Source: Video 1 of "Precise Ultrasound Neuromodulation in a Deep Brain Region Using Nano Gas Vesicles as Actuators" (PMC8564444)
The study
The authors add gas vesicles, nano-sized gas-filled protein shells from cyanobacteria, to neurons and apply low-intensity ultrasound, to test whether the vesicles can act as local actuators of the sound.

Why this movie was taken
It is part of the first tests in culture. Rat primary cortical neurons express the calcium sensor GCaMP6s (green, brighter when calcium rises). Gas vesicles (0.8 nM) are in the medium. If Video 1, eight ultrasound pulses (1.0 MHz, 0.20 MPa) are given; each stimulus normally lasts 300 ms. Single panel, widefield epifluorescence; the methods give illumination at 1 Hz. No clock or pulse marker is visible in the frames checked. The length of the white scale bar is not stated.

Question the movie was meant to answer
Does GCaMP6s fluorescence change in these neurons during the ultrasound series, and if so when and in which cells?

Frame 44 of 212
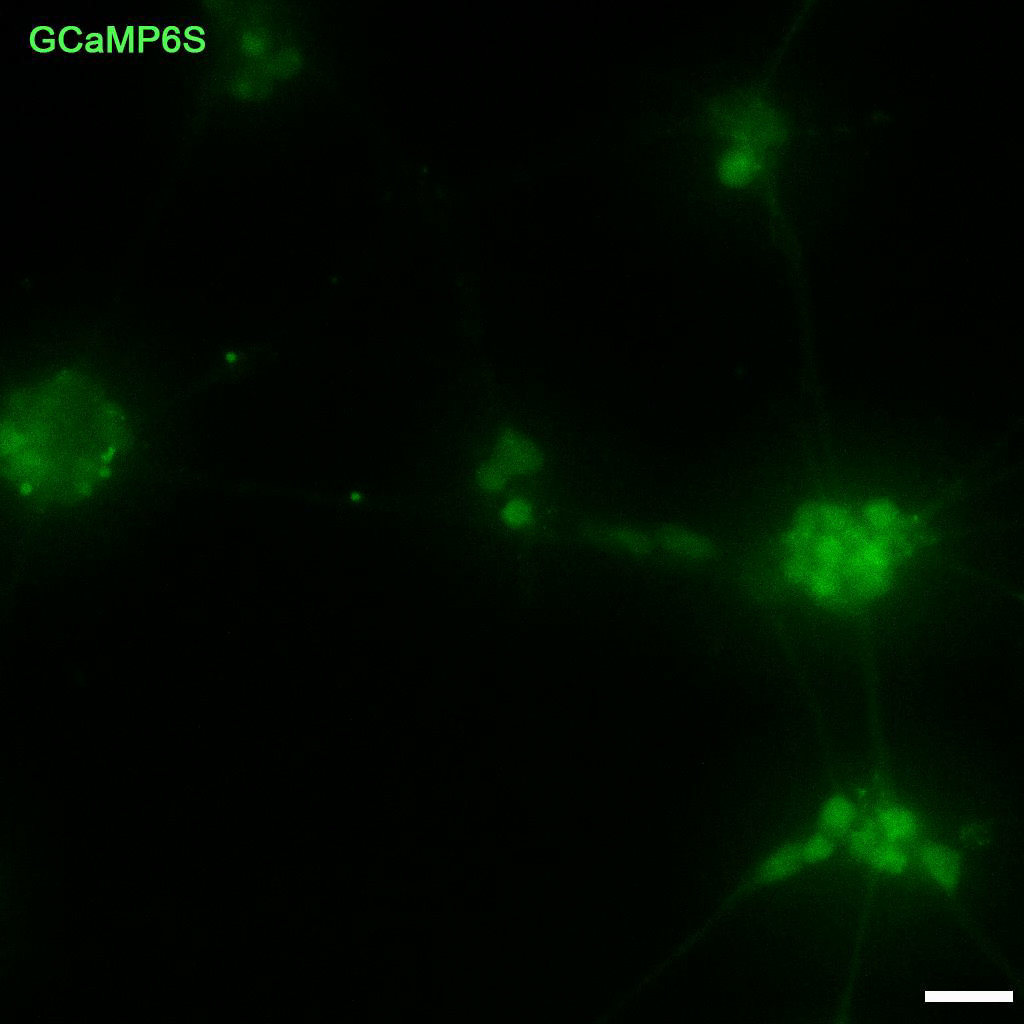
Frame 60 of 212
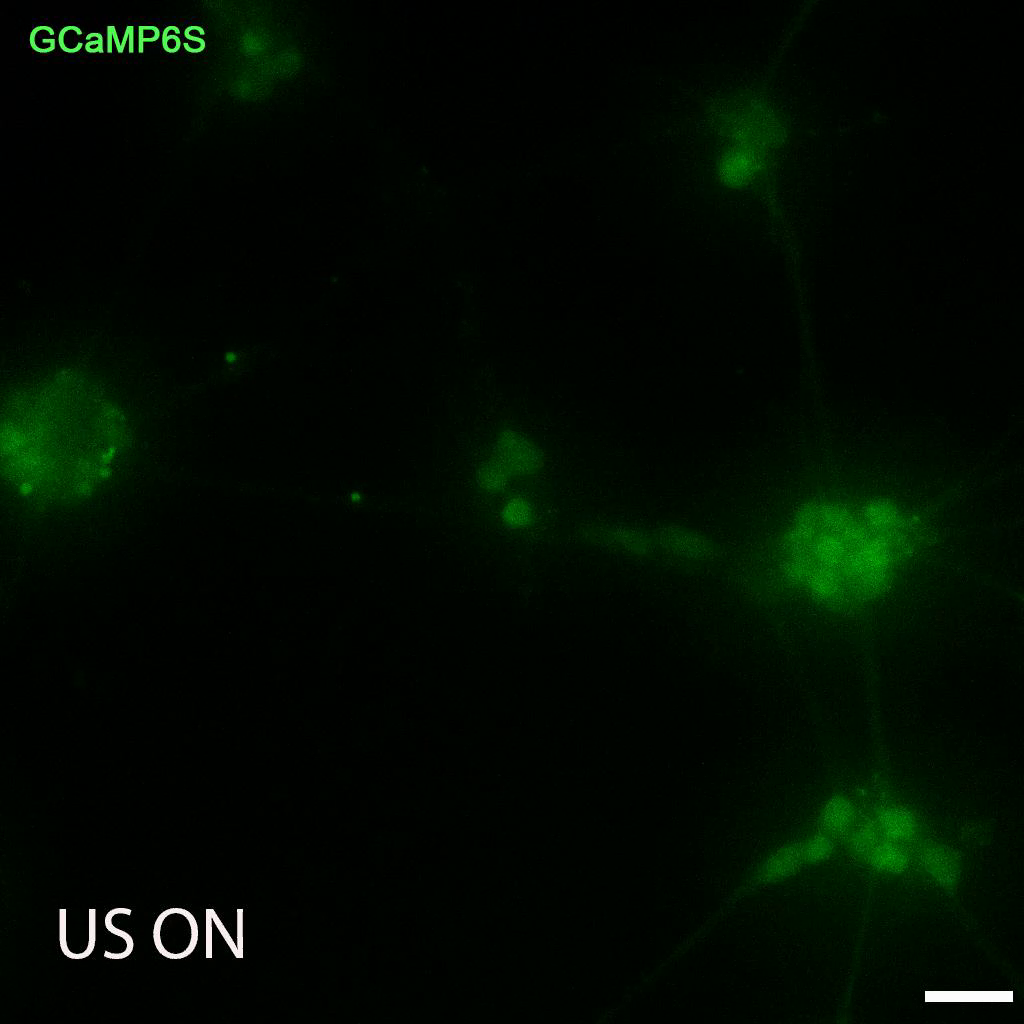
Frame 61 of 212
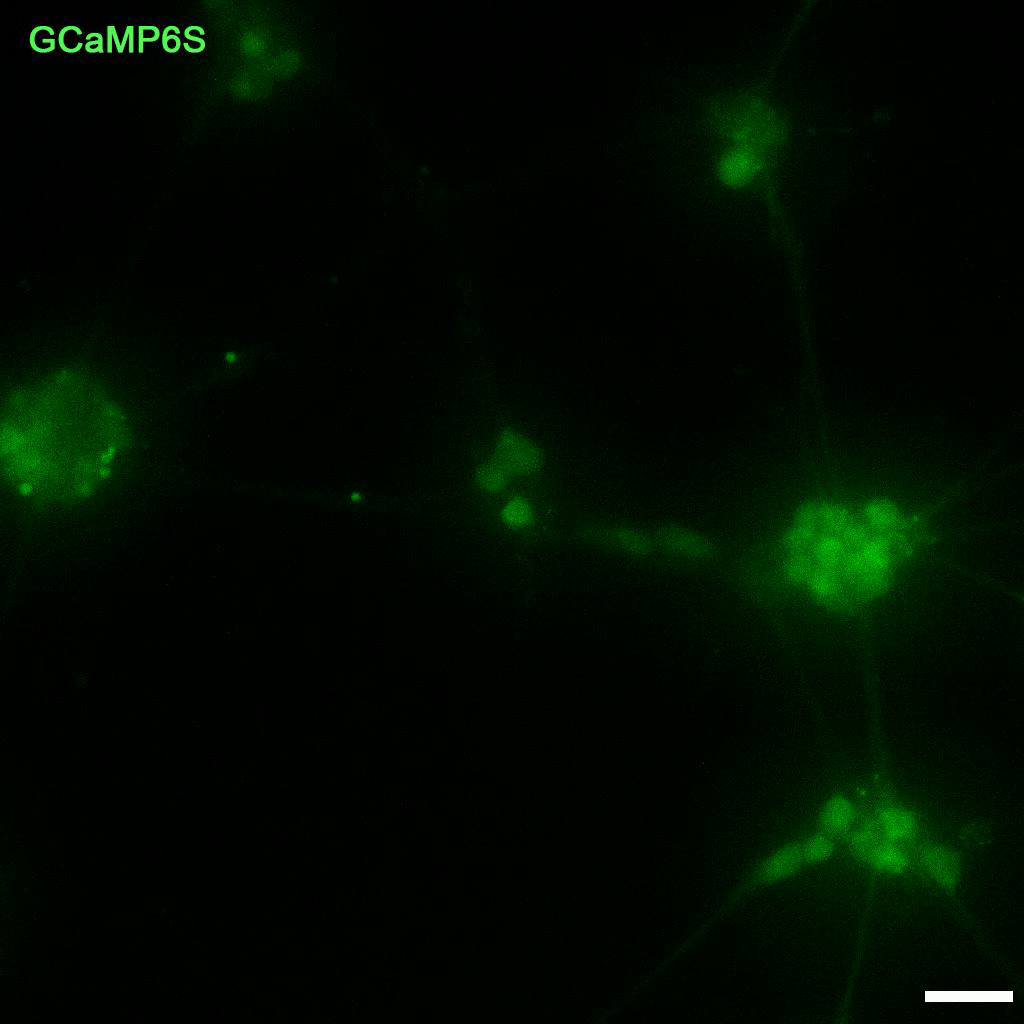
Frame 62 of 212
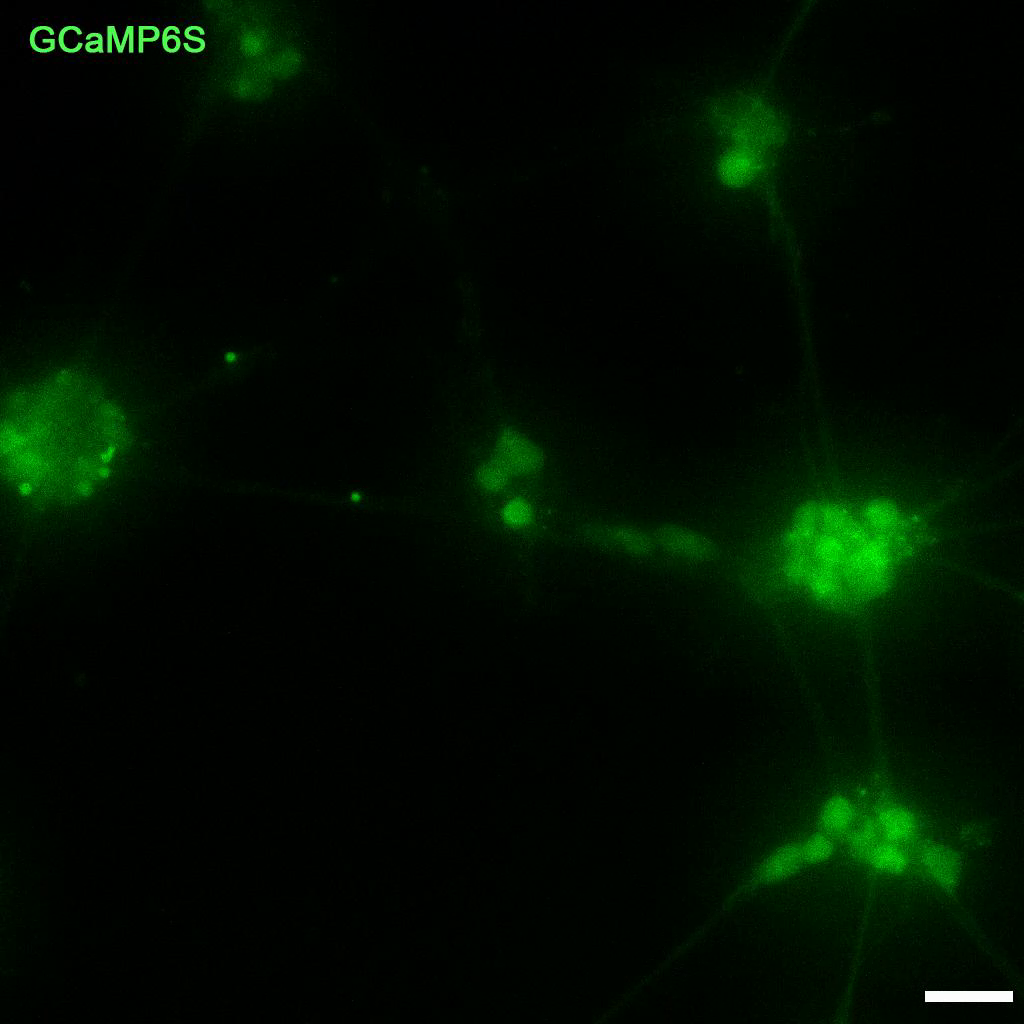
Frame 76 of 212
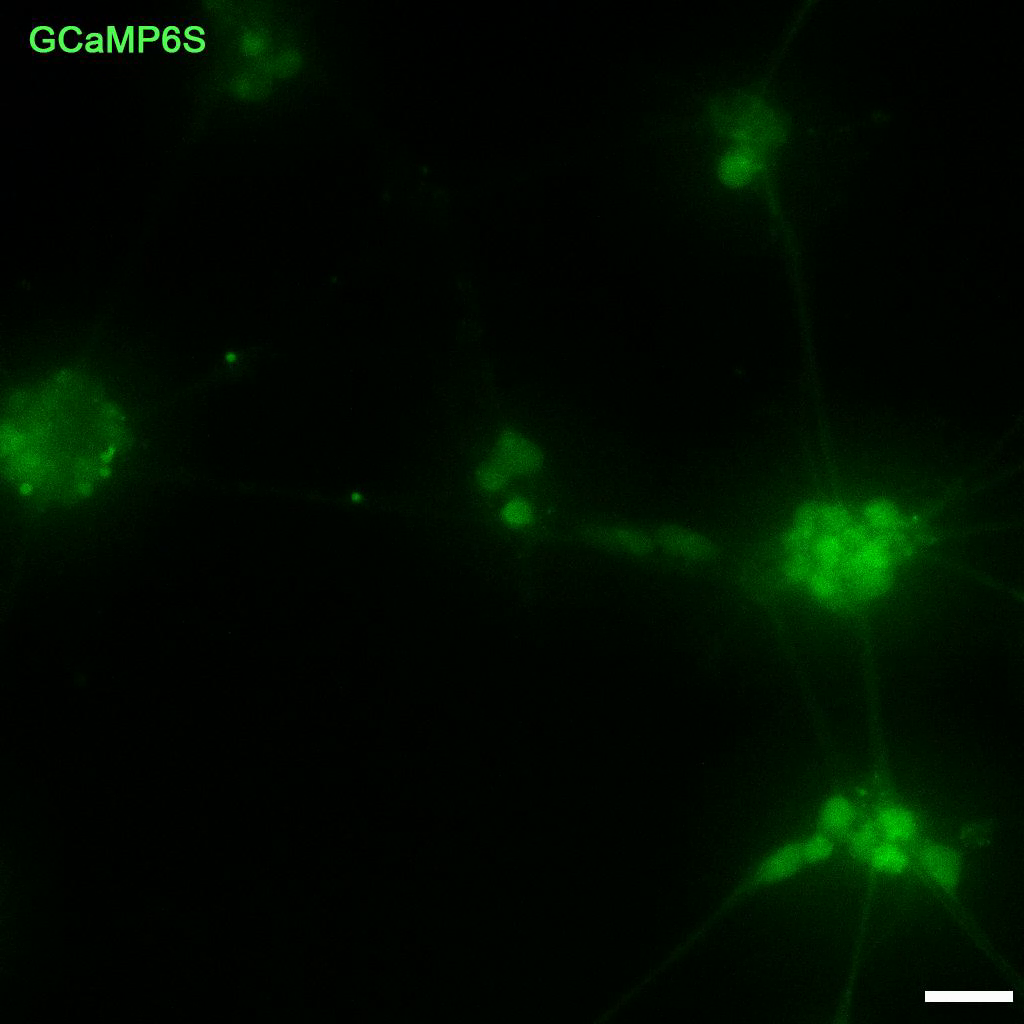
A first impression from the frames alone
Calcium signal switches on everywhere together but switches off as an ordered sweep across the field, repeated after all five pulses. Frames: the rise is shared within the 1 Hz resolution. The end of the plateau is not: it comes first on the left and upper left, at about 6-8 s, and last in the two right-hand clumps, at about 10-14 s. The same order recurs after each of the five pulses, and isolated puncta follow the nearest clump. Established knowledge: GCaMP6s unbinding takes a second or less to a few seconds and has no reason to vary with position. Inference: an off-front tied to location rather than cell type suggests a shared spatial variable. Candidates are a vesicle cloud displaced by the sound and drifting back, clearance of released glutamate, potassium or ATP, medium flow or warming, a graded sound dose that sets how long channels stay open, or a moving change in the light path. The background does not predict this.

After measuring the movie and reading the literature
Signal starts everywhere together, ends as travelling front
In one dish, after each of five ultrasound pulses, cultured neurons brightened together within about a second, but the brightness then went off as a roughly straight front sweeping diagonally across the field, and whether the cells' calcium or the light reaching the camera was changing could not be settled.

What is not known comes first. This dish has no calcium-independent dye, flow tracer or no-vesicle movie, so the cause is untested; one new check went against the simplest calcium reading.

What is seen is firm. Cultured neurons bathed in gas vesicles received five marked pulses. Onset is shared: the first frame after each marker holds about the same fraction of the step in every bright soma, with no spatial trend. The end is ordered. Half-fall runs from about 7.5 s at upper left to about 16 s at lower right after pulse 1, and to about 22 s later. Of 910 pairs of points separated along the front, 894-910 end in the predicted order in each of five pulses. A plane explains 97-98% of variance over 48 points. The gradient also runs inside clumps, in 30 of 30 clump-pulses, and resting brightness explains none of it. Drift and clipping do not produce it. The front is not perfectly rigid: it turns at pulse 5, steepens in clumps, and the falls broaden downstream.

So something moving, or at least tied to place, probably ends the response. Transport of medium or vesicles is an inference. A sound dose graded over so small a field is unlikely to give seconds of difference inside one clump, and a network wave need not be planar across sparse clumps, but neither is excluded.

Is it calcium? Evidence for: the paper's calcium-free responses are about a quarter as large; propidium objects in Video 2 stay within 1% at the first pulse, though some rise up to 8% later; a slow residue here differs between structures. Evidence against: the fast step is nearly one common multiplier; all 95 clear spots brighten; soma-free glow beside clumps ends at times outside the range of that clump's cells on 35 of 40 sides, as though dimming followed position in the image. Out-of-focus neurites could do this too. A vesicle cloud altering light collection remains about as likely as true calcium recovery.

The source paper shows averaged traces and peak bars; Figs 2, 3, S1-S3 and the passages read contain no timing map. The nearest other opened works concern streaming-dependent responses and vesicles moved by sound. New is the repeatable off-front after a shared onset, in one field. The deciding test is a red reference protein with labelled vesicles and a rotated dish.

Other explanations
1) OPTICAL FRONT (about 38%): the vesicle suspension is milky, so a displaced and returning cloud could change the light collected. FOR: pixel lines with r 0.997-0.999, slopes 1.64-1.89 at pulse 1; plateau/pre ratio CV 0.4-3.1% within clumps (these values used a wrong-sign offset and include shared glow; the local-contrast version scatters more, SD up to 0.13); already-raised cells multiplied nearly equally (log slope 0.05, -0.12, -0.21, -0.14; pure saturation predicts -1); glow test 35 of 40. AGAINST: inverted microscope, vesicles in the medium above cells, so the main path need not cross them; fine contrast and diffuse light rise by equal factors (BR 1.91 v 1.89); calcium-free and propidium evidence is from other dishes only.
2) GRADED SOUND DOSE (about 8%): left groups respond less (slope 1.64-1.68 v 1.85-1.89) and amplitude explains R2 0.40-0.53 overall, but nothing consistent within clumps; the field is called relatively homogeneous centrally. Downstream broadening of falls is mildly in its favour.
3) NETWORK REPOLARISATION or spreading-depolarisation-like wave (about 7%): plausible speed if the bar is 50 um, but roughly planar over sparse clumps. Distance along neurites could not be tested: neurite timings are too noisy.
4) SENSOR SATURATION or cell differences alone (about 4%): plateau/base is about constant over pulses (1.83-1.91), as saturation would give, but cell-by-cell ratios and position dependence oppose it.
5) Drift, focus, clipping, editing or other (about 3%): checks. Lamp gain alone cannot make a front.

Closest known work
NEAREST OPENED: PMC8564444 (source): same stimulus, averaged traces. Left as new: the end of the response is ordered in space as a repeatable front while onset is shared.
PMC8510583 (passages opened): cultured cortical neurons respond to ultrasound pressure combined with acoustic streaming. Same: flow matters. Differs: micropipette source, no vesicles, no off-front in passages read.
PMC8789820 (passages opened): GCaMP6f responses of cultured neurons, about 200 ms onset delay. Differs: no vesicles, no ordered recovery in passages read.
PMC9946353 (passages opened): gas vesicles are moved by sound. Differs: no neurons.
PMC10607672 (not opened, abstract): modelled propagated repolarisation in a cardiac strand, a formal analogue in coupled cells.
PMC5640625 (not opened, abstract): astrocyte calcium on-waves.
Nine searches found no synchronous-onset, ordered-offset report under ultrasound.

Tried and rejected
Clump identity, amplitude and resting brightness as sufficient causes. Local-contrast traces to remove scattered light: agree for bright somata, noisy for dim ones. Search for a non-responding object: loose threshold gave compression noise; strict threshold, all 95 brightened, lowest 1.24, so no internal reference. First factorisation used a wrong-sign offset; redone by local contrast. Glow test went against my calcium reading; I lowered its probability. Background unusable, display-clipped near 2 counts. Neurite-distance regression not possible. 'Falls superimpose' softened after measuring downstream broadening. Video 2 has no usable plateau.

